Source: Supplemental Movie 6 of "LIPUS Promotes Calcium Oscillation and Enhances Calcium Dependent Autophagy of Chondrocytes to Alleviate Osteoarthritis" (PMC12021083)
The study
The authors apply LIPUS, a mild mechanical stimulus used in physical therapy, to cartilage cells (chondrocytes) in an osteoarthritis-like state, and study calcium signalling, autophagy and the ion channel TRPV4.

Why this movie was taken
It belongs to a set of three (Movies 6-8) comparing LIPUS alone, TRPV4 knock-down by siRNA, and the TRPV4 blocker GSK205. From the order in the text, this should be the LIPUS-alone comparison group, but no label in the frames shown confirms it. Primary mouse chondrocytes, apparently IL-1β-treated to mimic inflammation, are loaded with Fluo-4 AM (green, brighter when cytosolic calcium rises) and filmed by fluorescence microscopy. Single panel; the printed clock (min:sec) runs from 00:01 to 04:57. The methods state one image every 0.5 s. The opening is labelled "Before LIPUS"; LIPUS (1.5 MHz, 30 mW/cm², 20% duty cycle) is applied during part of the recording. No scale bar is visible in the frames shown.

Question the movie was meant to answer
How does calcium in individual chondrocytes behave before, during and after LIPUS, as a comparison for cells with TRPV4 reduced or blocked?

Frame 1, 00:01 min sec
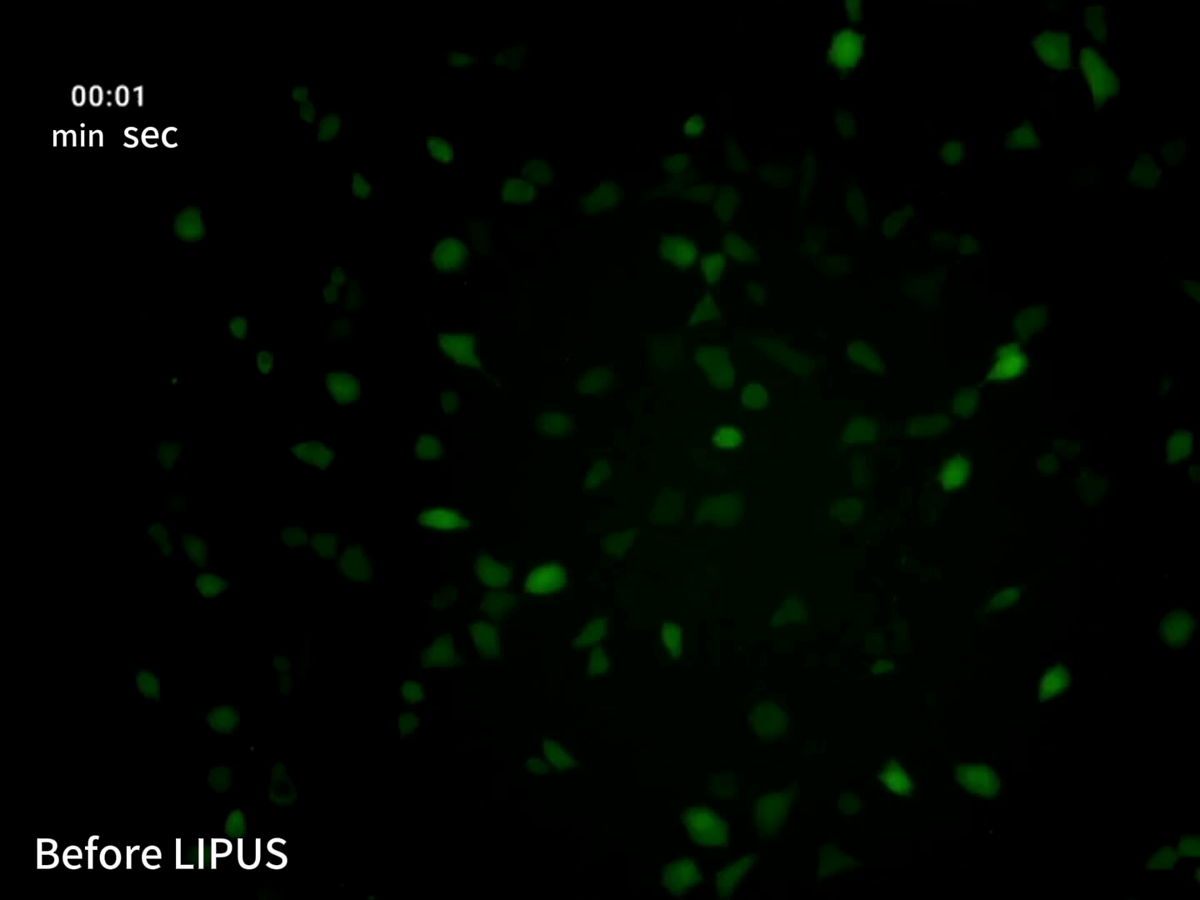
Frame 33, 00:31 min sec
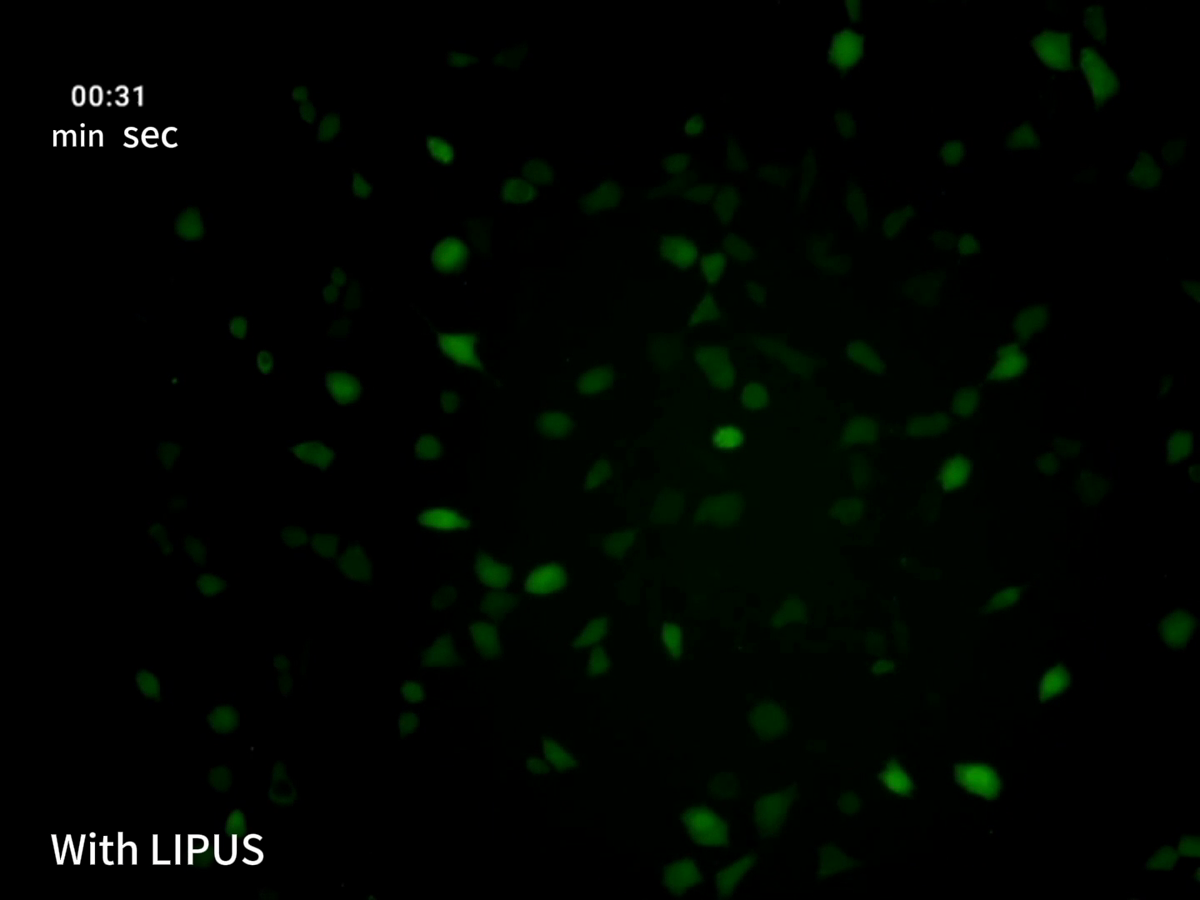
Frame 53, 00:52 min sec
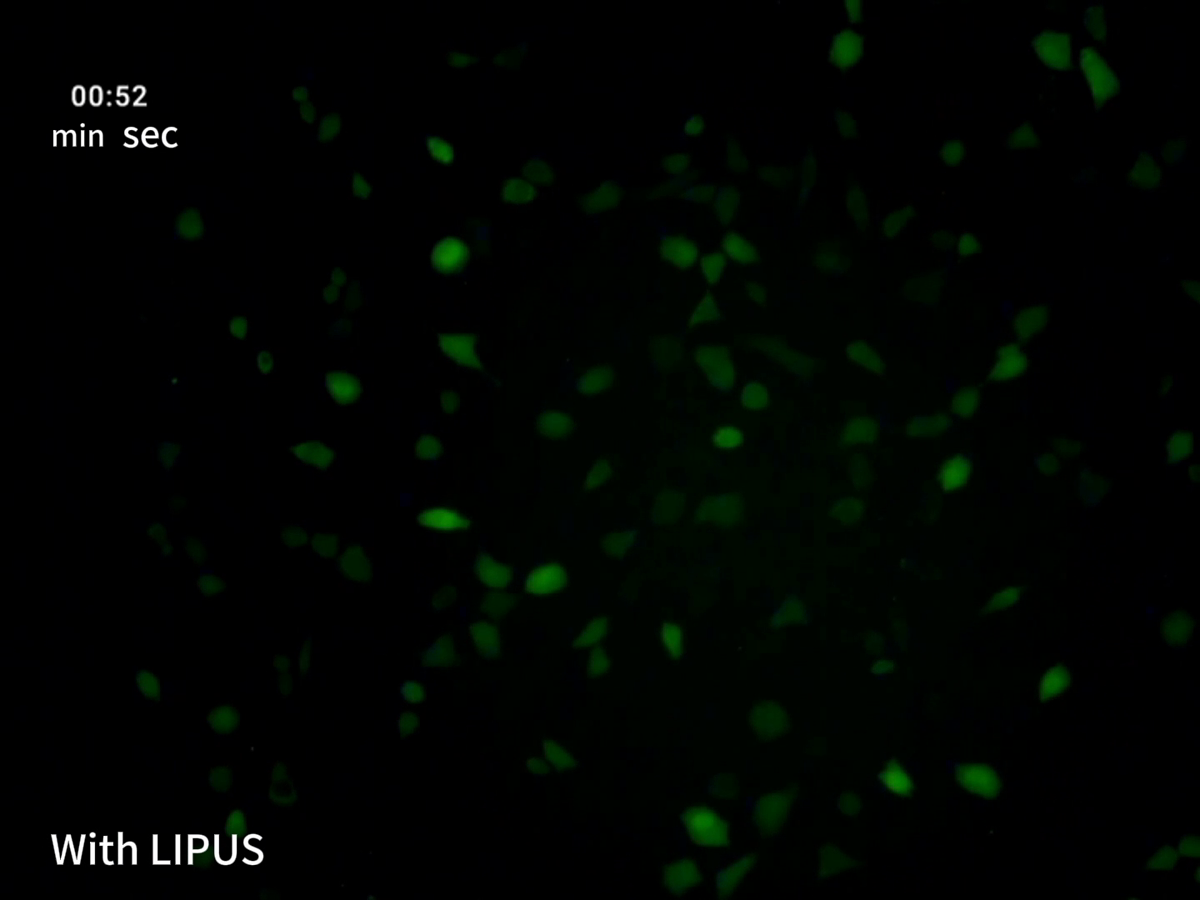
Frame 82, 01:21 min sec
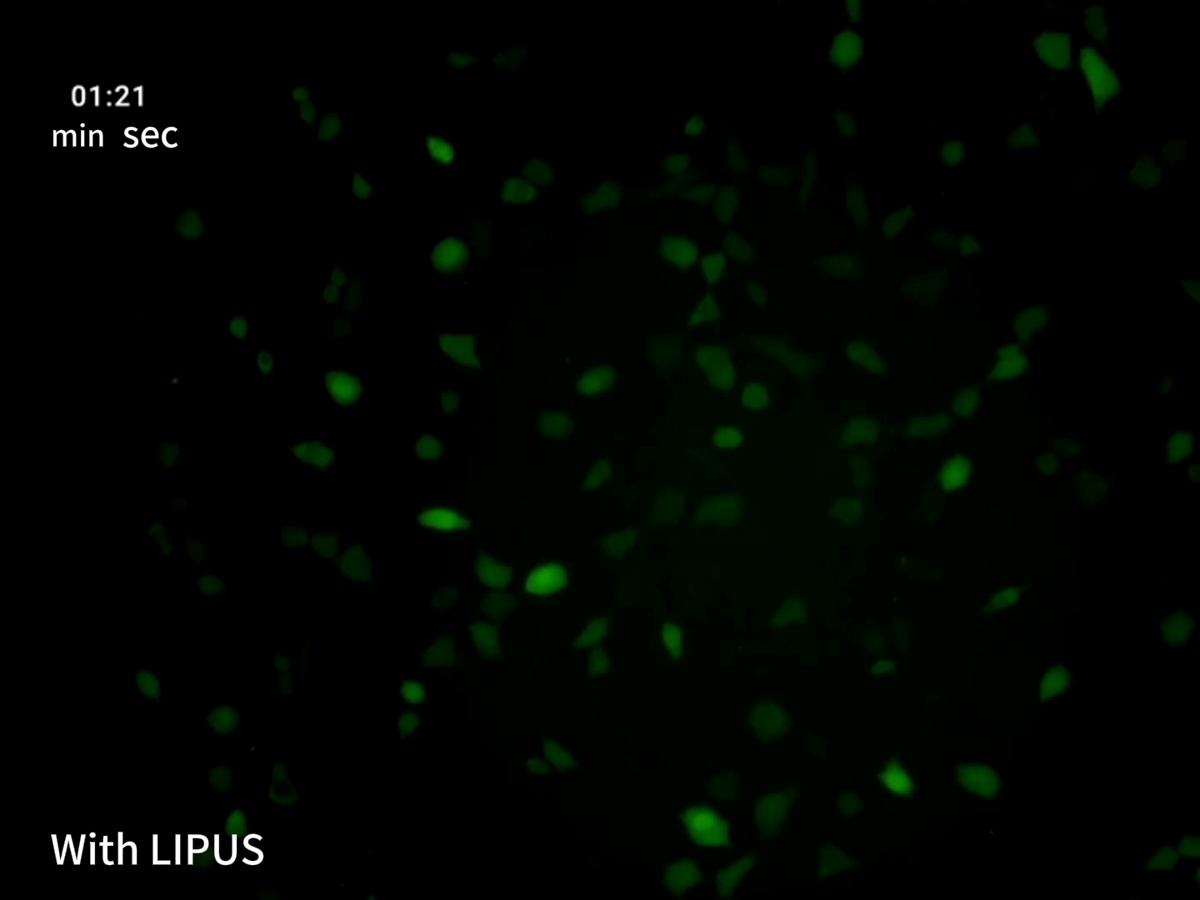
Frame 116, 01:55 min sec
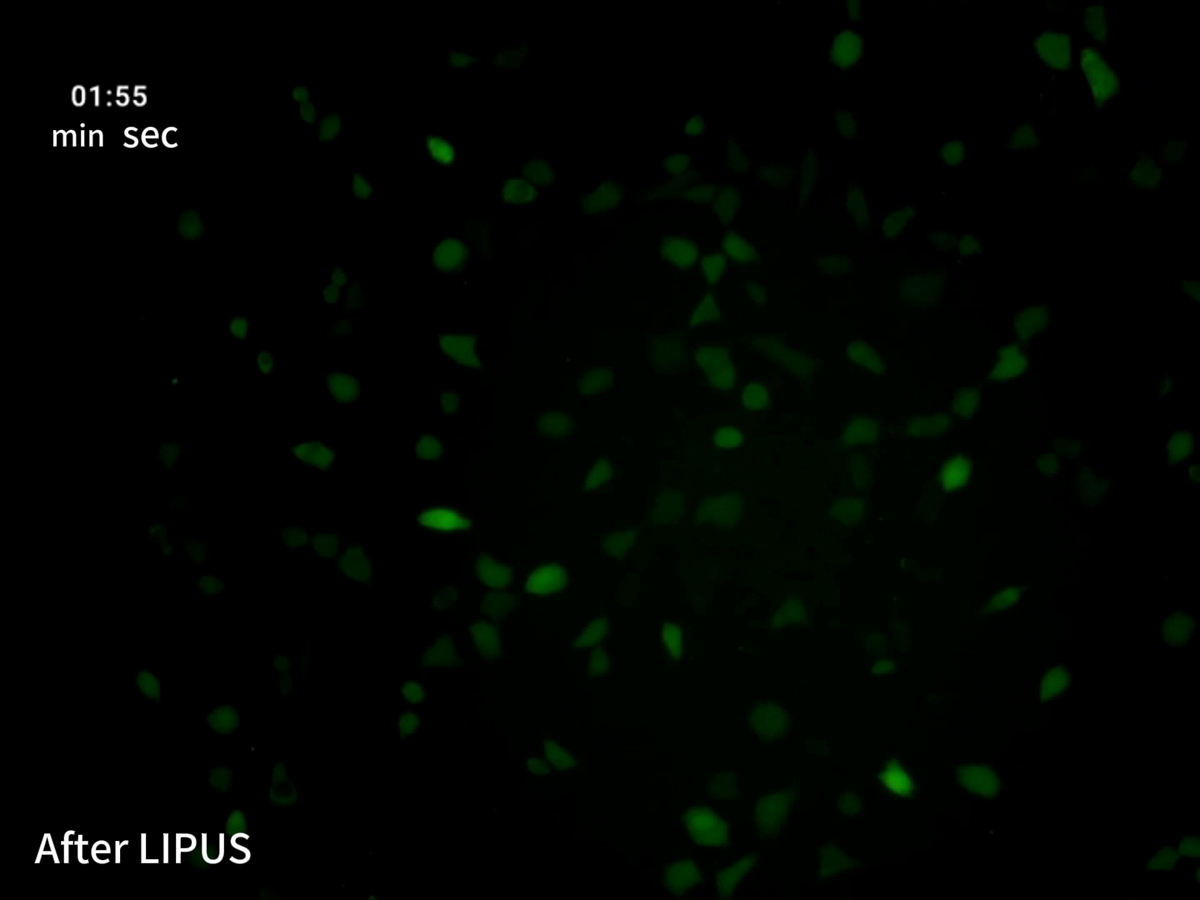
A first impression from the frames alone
If the frames are reversed, the peak of activity becomes a late build-up after LIPUS instead of a response during it. By the clock, peaks are commonest in the LIPUS window (19 in 61 s, against about 3-6 in the 28 s before and 6 in the last 90 s). With reversed images and a true LIPUS window at about 29-90 s, the sound would fall around printed 03:28-04:29, among the quietest periods. Firing and the number of bright cells would then grow for minutes after the sound. That would suggest slow recruitment, for example by ATP, IP3 build-up, store filling or TRPV4 sensitisation, or a drift unrelated to LIPUS. This depends wholly on the inversion.

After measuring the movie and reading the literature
Ultrasound calcium movie, and its plot, run backwards
One published film of cartilage cells under mild ultrasound is very probably played in reverse; in its true order only 5 of 42 calcium flashes begin during the presumed ultrasound minute and 24 begin one and a half minutes or more after it, but nothing here shows that the ultrasound caused them.

What goes against a LIPUS-caused build-up comes first. There is no stimulus trigger, raw time stamp or long-baseline sham. The other LIPUS-alone recording opened, Movie 2, has a flat rate (late minus during 0 per min, 95% -6 to 6). No-LIPUS Movie 1 rises a little late (1 event at 30-90 s, 6 at 180-300 s). Cause and mechanism are untested.

What is well supported is that Movie 6 runs backwards. Calcium in these cells normally jumps up and decays slowly. In Movie 6, 37 of 41 transients, 27 of 30 cells, do the opposite, in every third of the file; in Movies 1, 2, 7 and 8 together only 13 of 67 do. Ten of those 13 are in Movie 2, so shape alone is not absolute. An independent marker helps: the field shifts by a few pixels during and just after LIPUS in Movies 2 and 8, not in Movie 1. Movie 6 shifts at printed frames 190-270, labelled After LIPUS; reversed, the shift falls on the LIPUS window and correlates 0.94 with Movie 8, against -0.21 as printed. Movie 7 drifts throughout and cannot be used. Central glow fades first only in reversed order, though it partly returns. I put reversal at 95%.

The plot shares the problem. Fig. 5D ROI4's five peaks, read by eye, fit movie cell 36 in printed order within 0.3 frame, and five more ROIs match cells; two were not matched. The plot appears to cover movie frames 1-249 with LIPUS lines at about 23-66, disagreeing with the movie labels. Fig. S7A, stills of this experiment, could not be opened.

In corrected order the timing claim holds for this one recording: 2, 5, 11 and 24 events before, during, at 90-180 s and at 180-300 s, from 2, 4, 9 and 22 of 126 cells. During is indistinguishable from before (+1 per min, -2 to 4). Late over during is marginal (+7, 0 to 13.5), late over before firmer (+8, 1 to 14.5). The excess appears in all radial zones and at four thresholds, so it is not simply focus drift, although part of the slow brightness trend is position-dependent.

Activity outlasting LIPUS is reported in the paper's zebrafish, and a minutes-delayed LIPUS calcium response is in print for lymphatic endothelium from an overlapping group. The remaining new biology is that timing in inflamed chondrocytes, seen once. The firm result is about frame order: this movie and Fig. 5D should not be used as evidence for a response during the sound. Whole-recording peak counts are unaffected by order.

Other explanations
(a) Printed order correct, slow-ramp and fast-fall calcium signals. For: 4 of 41 transients have the normal shape reversed, and 10 of 39 in M2 share M6's shape, so the shape alone is not absolute. Against: sister movies overall 13 of 67, displacement about 100 s after the LIPUS label ends, glow growing with exposure. About 4%.
(b) Late rise is drift or spontaneous activity unrelated to LIPUS. For: Movie 2 flat (late minus during 0, -6 to 6); no-LIPUS Movie 1 also goes from 1 event at 30-90 s to 6 at 180-300 s; one recording, 30 s baseline. Against: M6 has 24 late events in 126 cells, M1 6 in 113. About 60%.
(c) Optical. For: slow brightness change depends on position (late/mid 1.01 centre, 1.24 edge; early/mid 0.94, 1.24). Against for discrete events: late exceeds during in all three radial zones (6 vs 1, 9 vs 3, 9 vs 1). About 10% for events, likely for part of the slow trend.
(d) Delayed recruitment via ATP, IP3, stores or TRPV4. For: precedents in print, few events in M7/M8. Against: absent in M2; no test here separates the mechanisms. About 25-30%.
(e) Splice or partial reversal: no duplicate or jump frames, reversed shape in all thirds. About 1%.

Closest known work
Nearest: PMC13721939 (opened), overlapping group; states LIPUS calcium activation in lymphatic endothelial cells is delayed, with oscillations a few minutes after treatment; TRPV4-dependent. Same: late build-up after LIPUS. Differs: cell type, cold exposure, 20 min observation. Left as new: only the same timing in IL-1beta-treated chondrocytes, in one recording, and the reversed frame order.
PMC7290496 (opened): ultrasound in pancreatic beta cells, delayed and then persistent slow oscillations in low glucose, via ATP release. Differs: cell type, 45 MHz, delay while sound is on.
PMC8789820 (abstract opening only): gradual calcium build-up in neurons during focused ultrasound.
PMC11055729 (opened, methods passage only): LIPUS and TRPV4 in OA chondrocytes; no timing information in what I read.
PMC3368843 (opened, search terms hit only references): no conclusion drawn.
No erratum for the source found in one search.

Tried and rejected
Splice or duplicate frames: none. Movie 2 and Movie 6 as one field flipped or rotated: best correlation 0.42, no standout. First peak counts for the other movies contaminated by printed text and end frames; redone masked. Skew of d/dt as a general direction test: fails in Movies 7 and 8. Fading of median cell brightness: U-shaped in M6. Movie 7 displacement: continuous drift. Late slow brightness rise as pure calcium: rejected, partly position-dependent. Earlier wording that Movies 7/8 fit TRPV4 dependence of the late build-up: withdrawn, since Movie 2 lacks a build-up to block.

